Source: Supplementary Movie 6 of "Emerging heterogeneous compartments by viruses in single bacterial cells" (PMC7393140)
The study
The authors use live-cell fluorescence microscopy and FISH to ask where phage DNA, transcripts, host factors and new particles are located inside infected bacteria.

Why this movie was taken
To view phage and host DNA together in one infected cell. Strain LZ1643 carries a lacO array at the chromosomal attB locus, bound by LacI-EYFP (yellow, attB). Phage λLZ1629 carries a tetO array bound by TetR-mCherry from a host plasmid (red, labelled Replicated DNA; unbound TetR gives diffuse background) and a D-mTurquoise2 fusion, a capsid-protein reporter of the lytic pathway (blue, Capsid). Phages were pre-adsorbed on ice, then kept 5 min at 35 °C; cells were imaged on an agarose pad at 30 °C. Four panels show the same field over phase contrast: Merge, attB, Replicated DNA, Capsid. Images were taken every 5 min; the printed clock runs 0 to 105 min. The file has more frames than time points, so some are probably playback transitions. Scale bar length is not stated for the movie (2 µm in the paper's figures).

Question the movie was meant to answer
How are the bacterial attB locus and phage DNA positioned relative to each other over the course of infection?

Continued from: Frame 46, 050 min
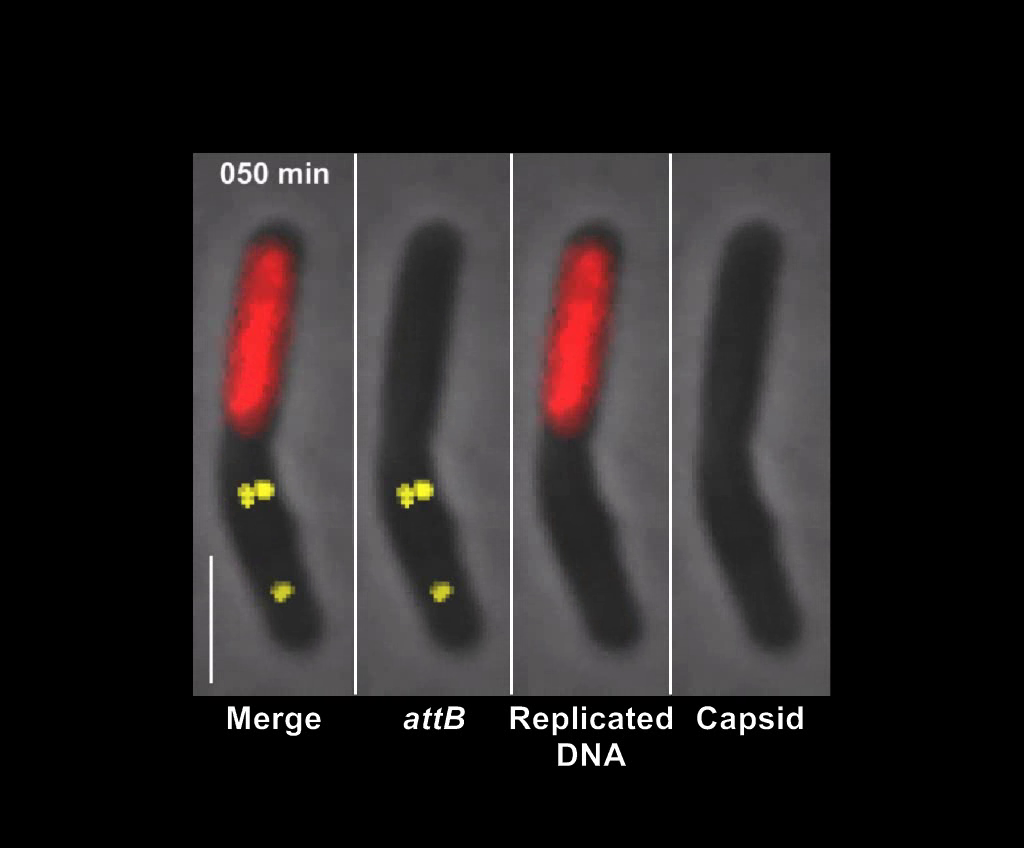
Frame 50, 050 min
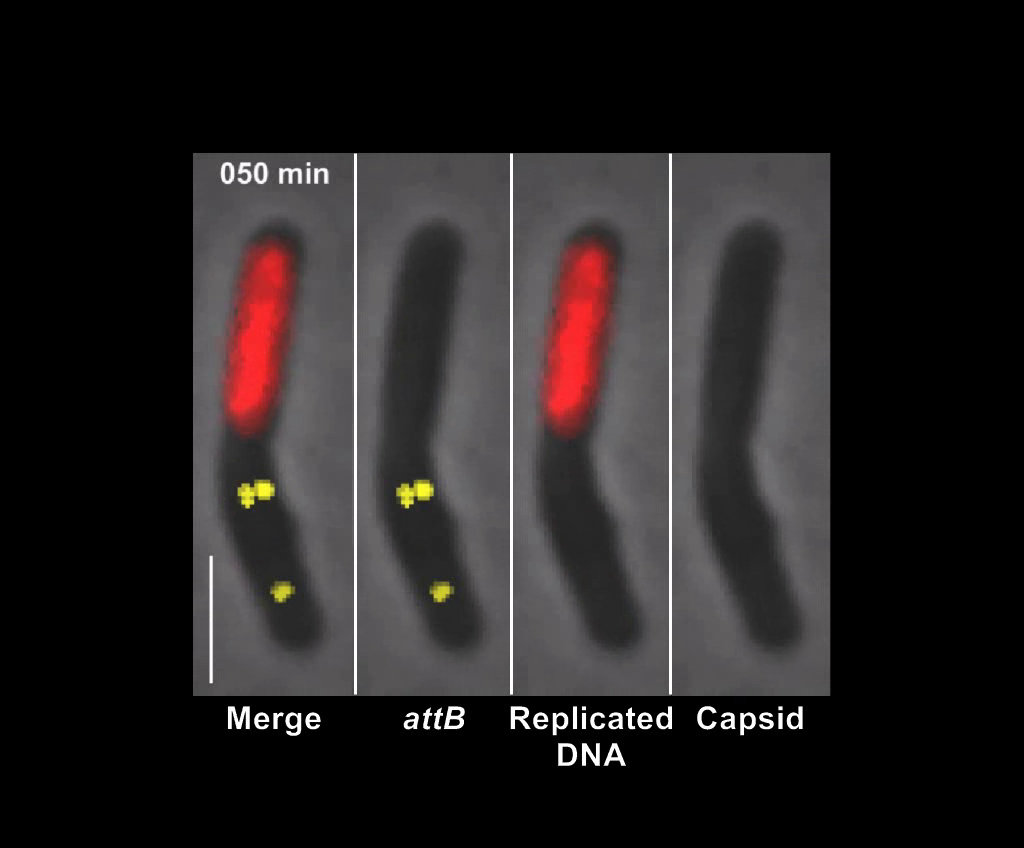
The infected cell is still at 50 min, and neither the phage DNA nor any attB focus has changed. This is the same time point held in playback, so it says nothing about whether replication or locus movement has paused.

The explanation for the dim polar end needs narrowing. A limited TetR supply should thin the label across the whole phage territory, yet here the polar part is dimmer than the part facing midcell. The phage DNA is therefore probably less dense near the pole, or lies partly out of focus there, perhaps in addition to TetR shortage.

The paired attB foci sit side by side across the cell's width, whereas segregating E. coli sister loci usually move apart along its length. If they are sisters, they have only just separated. Capsid reporter remains undetectable, so late lytic expression is not yet evident.

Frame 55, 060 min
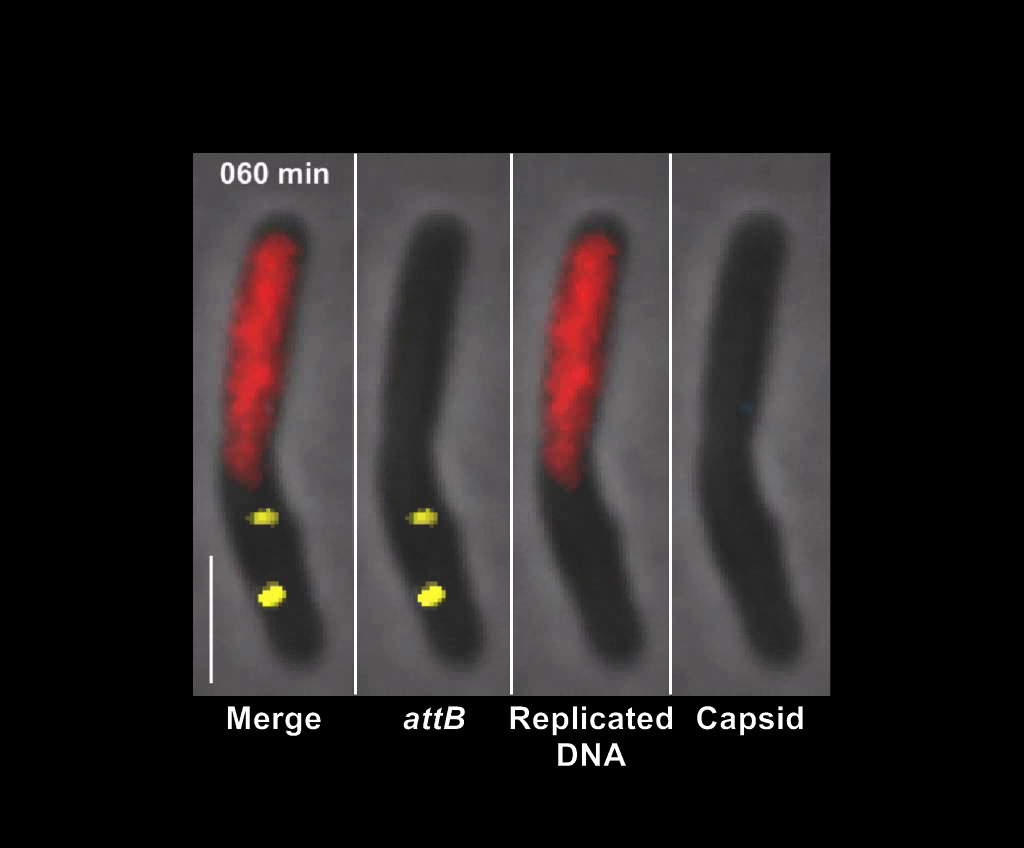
The phage DNA territory has now spread past midcell into the other half of the host, and its front is closing on the attB loci. The TetR-marked pool lengthens by about a quarter while the cell grows only slightly. It also becomes dimmer and patchier, as expected if limited TetR is spread over more copies, though bleaching could contribute. The dimmest part is now the advancing front, so the 50 min polar dimness was not a stable low-density region.

The nearer attB moves away from the phage, but more slowly than the front advances, so their gap shrinks. The farther attB barely moves, bringing the two host loci closer together. This favours displacement and crowding of host DNA over attraction to phage DNA. The paired foci, still visible at 55 min, become one elongated focus, weakening the case for separated sisters.

A very faint capsid spot appears at the cell edge beside the phage territory. It may be the first late expression, but could be noise.

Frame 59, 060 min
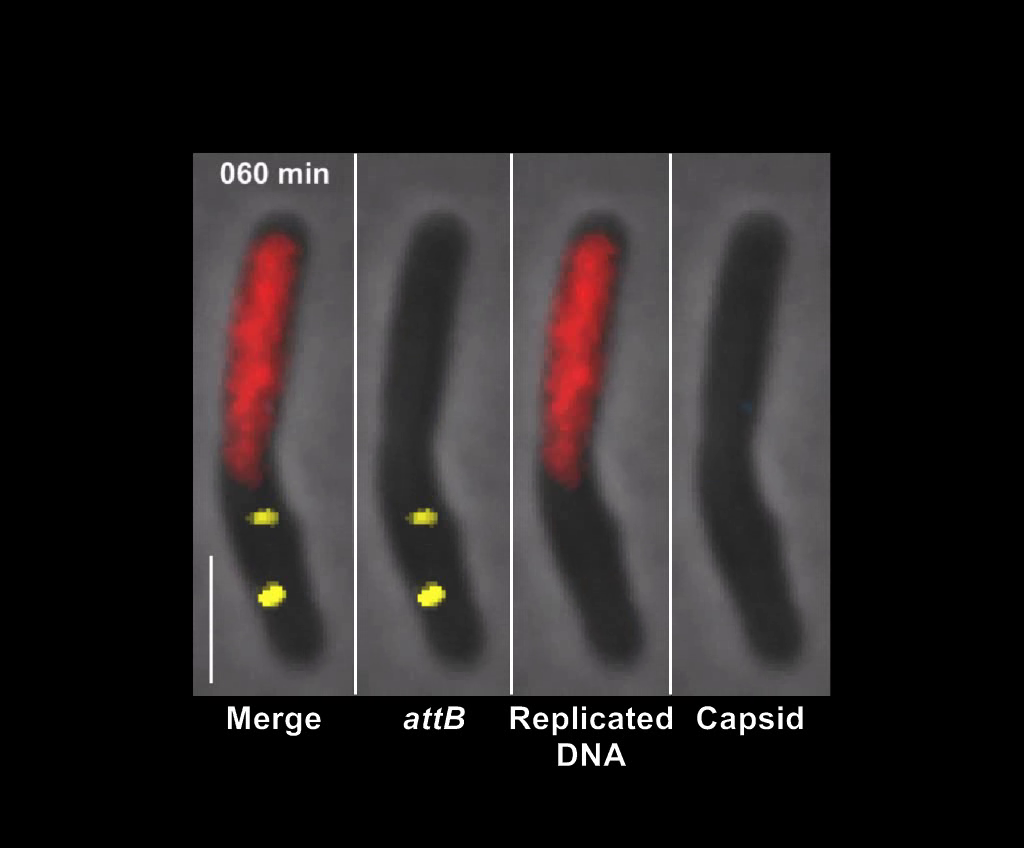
The infected cell is still at 60 min, and neither the phage DNA nor either attB locus has changed. This is the same time point held in playback, so it says nothing about whether replication or locus movement has paused. For the same reason, the persistence of the very faint capsid spot beside the phage territory does not confirm late expression. Only brightening or new capsid signal at later time points would do that.

One comparison bears on the sister-copy question. The attB focus nearer the phage is elongated across the cell but dimmer than the farther one. Two unseparated sister arrays would be expected to bind more LacI-EYFP, so a single locus, moving or slightly out of focus, is at least as likely, although LacI supply could also differ. A gap still separates this locus from the phage front, so the two DNAs show no visible contact.

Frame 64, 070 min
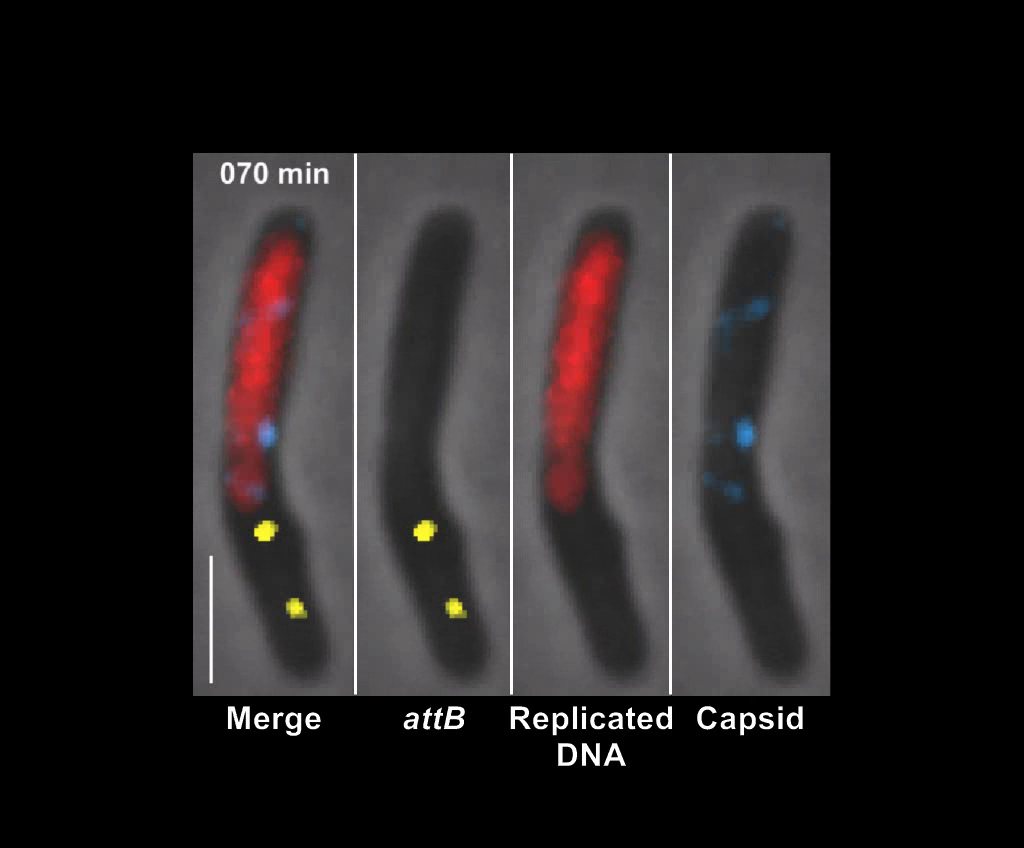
The infection has now entered late lytic expression, and the host's outcome looks lytic. The capsid spot doubted at 60 min brightens by 65 min and again by 70 min, when several new patches appear, so it was real late expression rather than noise. Nearly all the capsid signal lies within or beside the TetR-marked phage DNA, apart from a faint spot at the nearby pole, and none appears in the region holding attB. D protein is probably made near the phage genomes and gathers where heads are being filled with DNA, since in other work D binds head shells once they expand during packaging [PMC6784203]. The patches alone cannot distinguish finished particles from D aggregates.

The phage front advances, thin and close to the nearer attB at 65 min, then blunter with a narrow gap at 70 min. Both attB loci lie farther from the phage's starting pole, but hardly more than cell elongation predicts, and their distances to the opposite pole are unchanged. The closing gap therefore comes mainly from the phage side. The nearer attB, lobed at 65 min, becomes compact and now outshines the other, so my 60 min brightness comparison was unreliable evidence about copy number.

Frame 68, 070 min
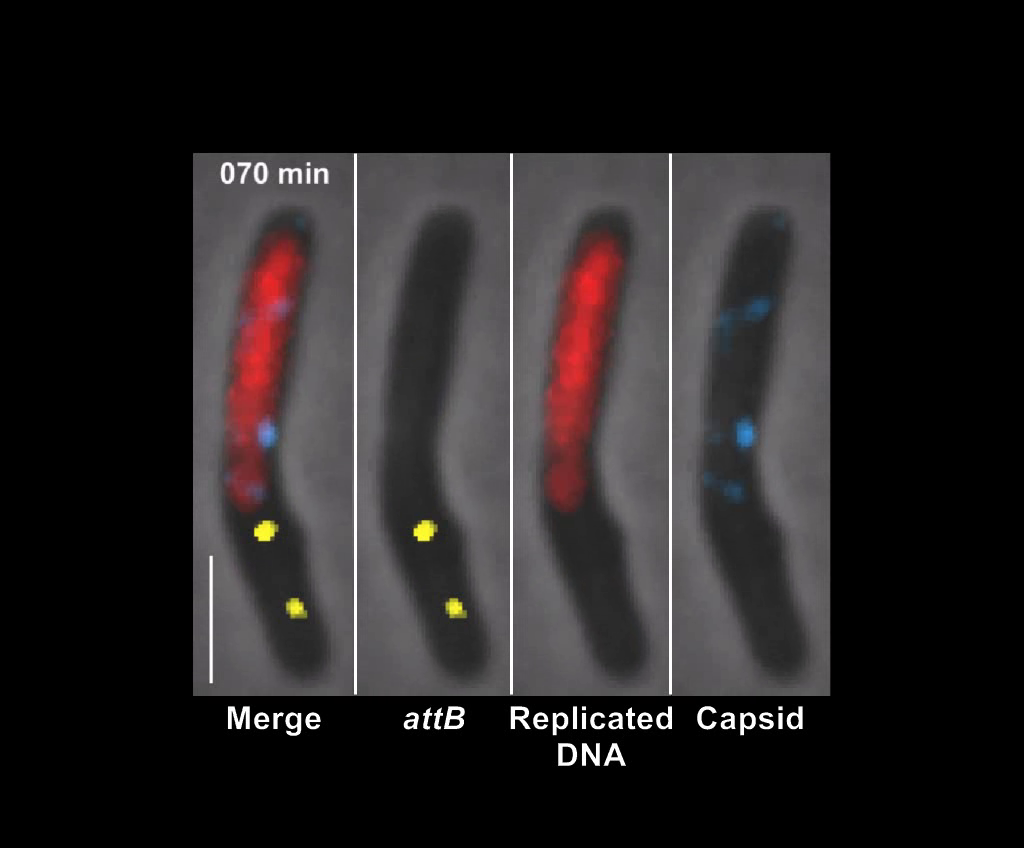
The infected cell is still at 70 min, and the phage DNA, the attB loci and the capsid patches are all unchanged. This is the same time point held in playback, so it says nothing about whether replication, capsid production or locus movement has paused.

My suggestion that D gathers where heads are being filled needs narrowing. The brightest capsid spot sits at the edge of the phage DNA territory near the cell's bend, and the band nearer the pole crosses between the two strongest TetR-mCherry regions, so capsid signal does not peak where labelled DNA is densest. Assembly might favour the territory's margins, where large head shells meet less crowding. Packaged genomes would also be hidden from TetR, so sites of filled heads could look poor in DNA. D aggregates excluded from dense DNA would look similar. A narrow gap still separates the phage front from the nearer attB.

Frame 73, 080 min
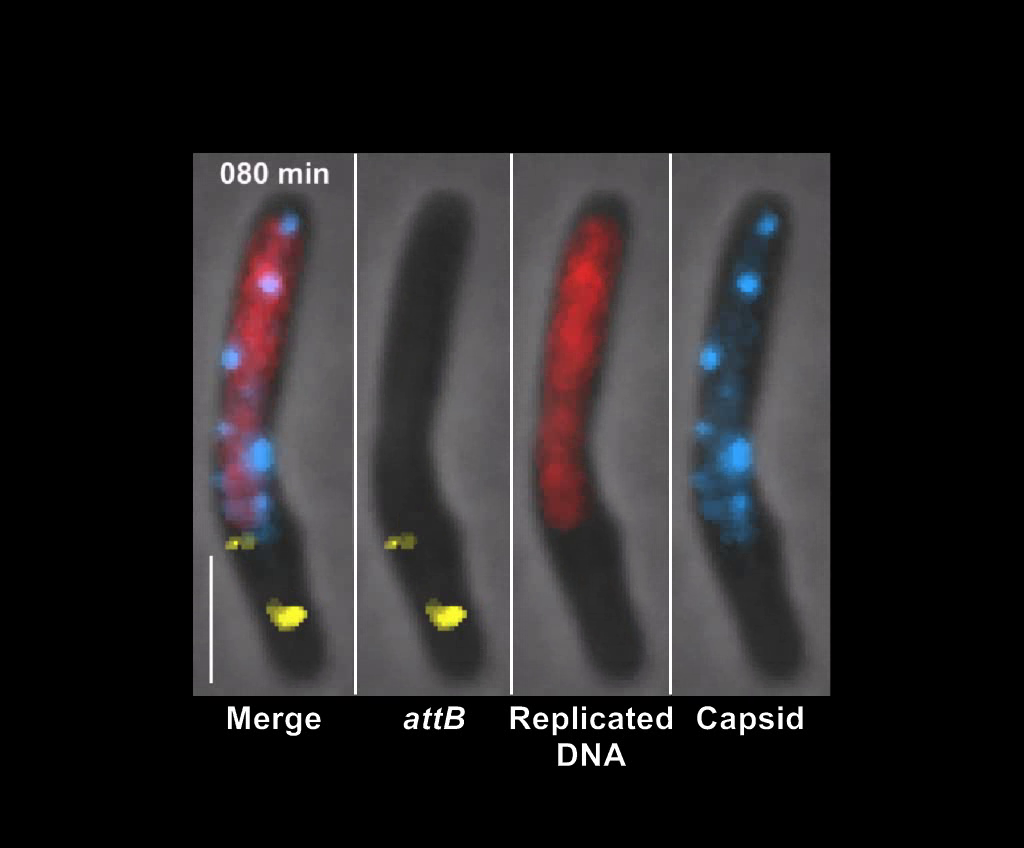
Late lytic expression is now rising steeply, and capsid protein is gathering into discrete sites inside and along the phage DNA territory. D-mTurquoise2 patches strengthen by 75 min. By 80 min several are compact and bright, the largest near the cell's bend, with weaker signal between them. One bright focus lies within dense TetR-mCherry signal, but taken together the bright capsid sites lie where TetR is weaker than the territory's average, so assembly at margins or in DNA-poor gaps remains possible. Free D should diffuse through the whole cell, so its near absence from the far half suggests most is held in large assemblies or bound to phage DNA. Whether these are filled heads remains unknown.

The phage front advances and leaves almost no gap to the nearer attB, while faint capsid signal reaches just past it. At 75 min a dim attB companion spot overlaps the front, but it does not persist there. By 80 min the nearer locus lies dim and split against the cell edge, fitting crowding better than stable association. The cell has not lysed.

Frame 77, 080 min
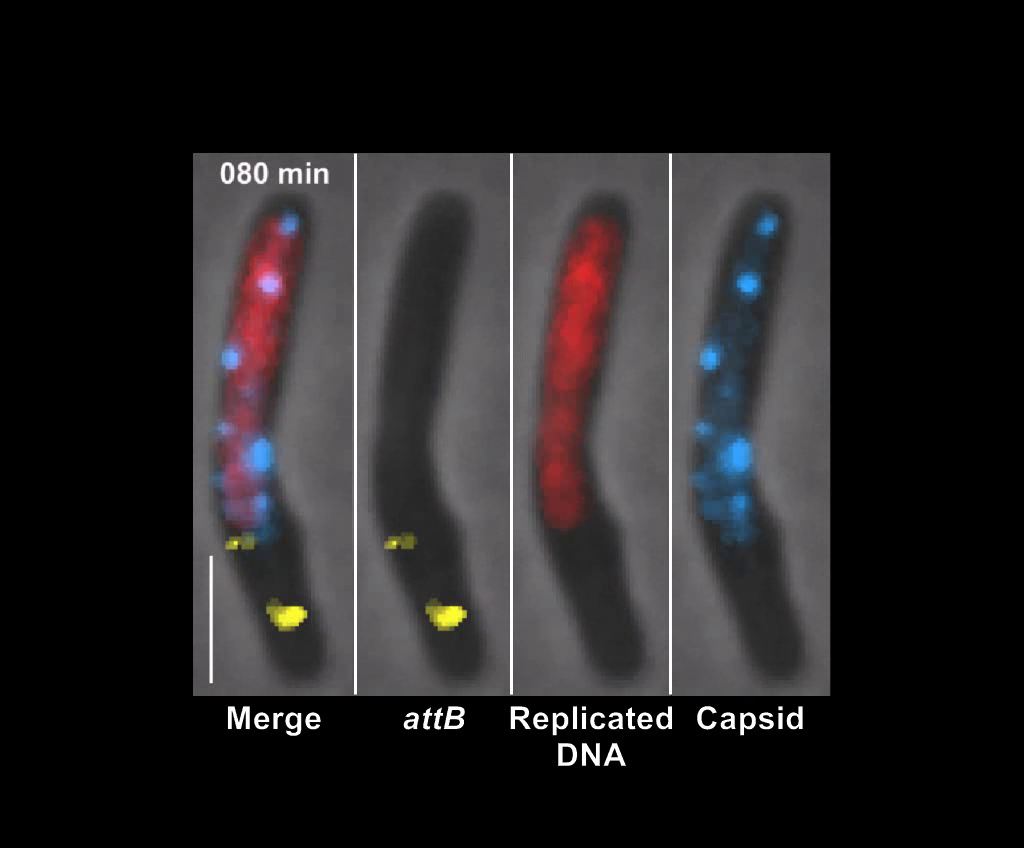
The infected cell is still at 80 min, and the phage DNA, both attB loci and the capsid foci are unchanged. This is the same time point held in playback, so it says nothing about whether replication, capsid production or locus movement has paused.

My last inference about free D needs narrowing: a dilute pool of D-mTurquoise2 in the far half could fall below the display threshold. What the cell does show is a steep difference, with weak capsid signal between the foci filling much of the phage territory and fading just past its front. Retention of D on phage DNA or in small assemblies is therefore likely, but free D elsewhere is not excluded.

The nearer attB lies at the phage front without clear TetR-mCherry overlap, so closeness at this resolution does not show contact or integration. The cell outline remains intact.

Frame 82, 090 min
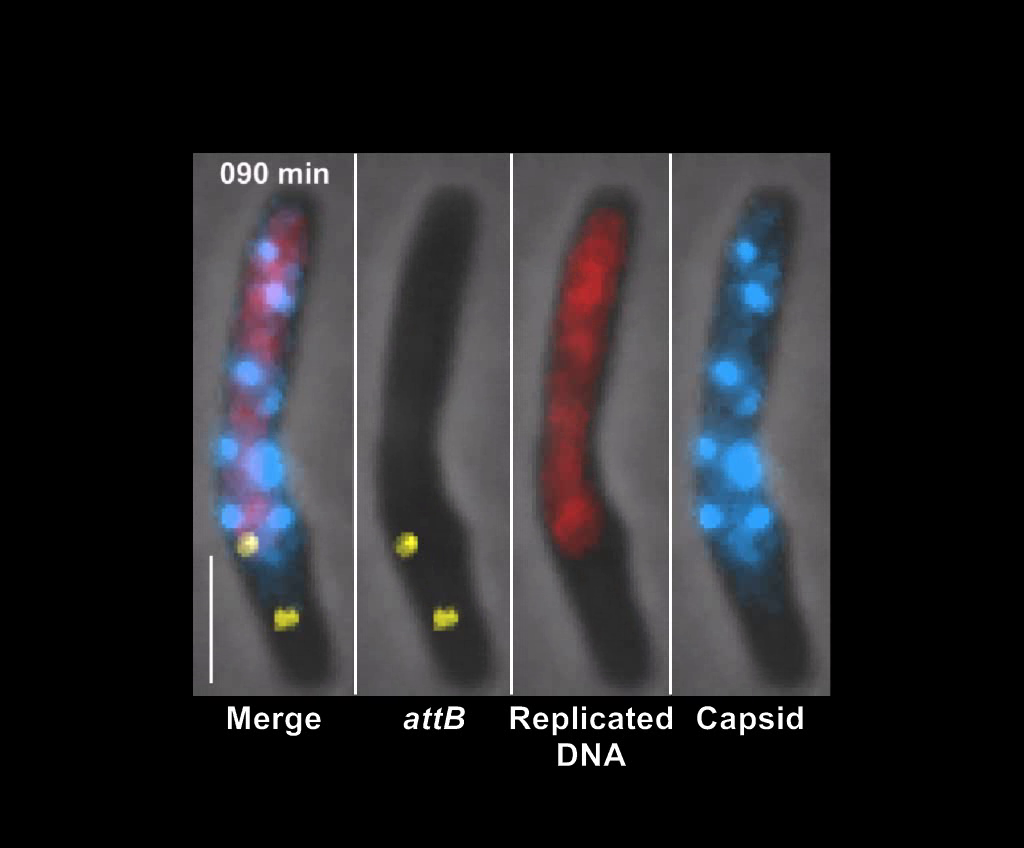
Late lytic expression keeps rising, and capsid protein is building more and larger clusters while the phage DNA territory becomes patchier. By 85 min the polar capsid spot is gone and paired foci lie nearby. By 90 min several foci are bright, and the largest, at the bend, is probably many heads or a D aggregate, though display saturation exaggerates its size. Weak capsid signal now extends well past the phage front, so D is less strictly retained on phage DNA than I suggested. TetR-mCherry thins between patches, perhaps as DNA is packaged out of TetR's reach, but bleaching or displacement by capsid clusters could look similar. The host is elongating at about half its earlier rate, perhaps because late phage synthesis takes over its resources.

The phage front gains little beyond cell elongation by 85 min, then advances as a rounded lobe. The nearer attB shifts away by 85 min, then back, and most of it overlaps the lobe at 90 min. This reversal favours local wandering within crowded cytoplasm over steady displacement. Projected overlap does not show contact or integration. In other work, integration can occur in lytic cells, but late overlap also arises with integrase-deficient phage, so proximity alone can produce it [PMC5300877]. The cell has not lysed.

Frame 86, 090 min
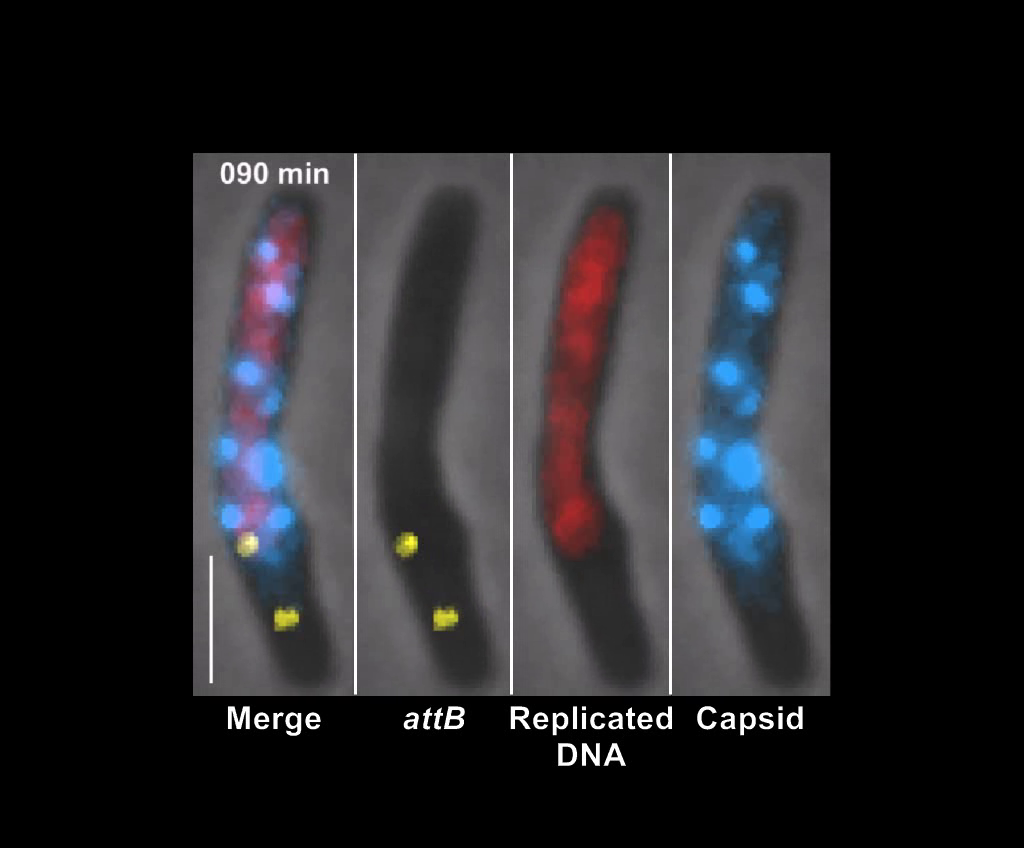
The infected cell is still at 90 min, and the phage DNA, both attB loci and the capsid clusters are unchanged. This is the same time point held in playback, so it says nothing about whether packaging, capsid production or locus movement has paused.

Most capsid clusters lie along the sides of the phage DNA territory, as expected if assembly favours its margins. Near the bend and phage front they flank the TetR-marked DNA, and another sits where that label is thin. Large head clusters may be excluded from dense DNA, or packaging may have removed nearby DNA from TetR's reach. Clusters nearer the pole still overlap labelled DNA, though projection could create that overlap.

The farther attB remains well clear of the phage DNA, so only one host locus is close to it. The cell outline is intact, so lysis has not begun visibly.

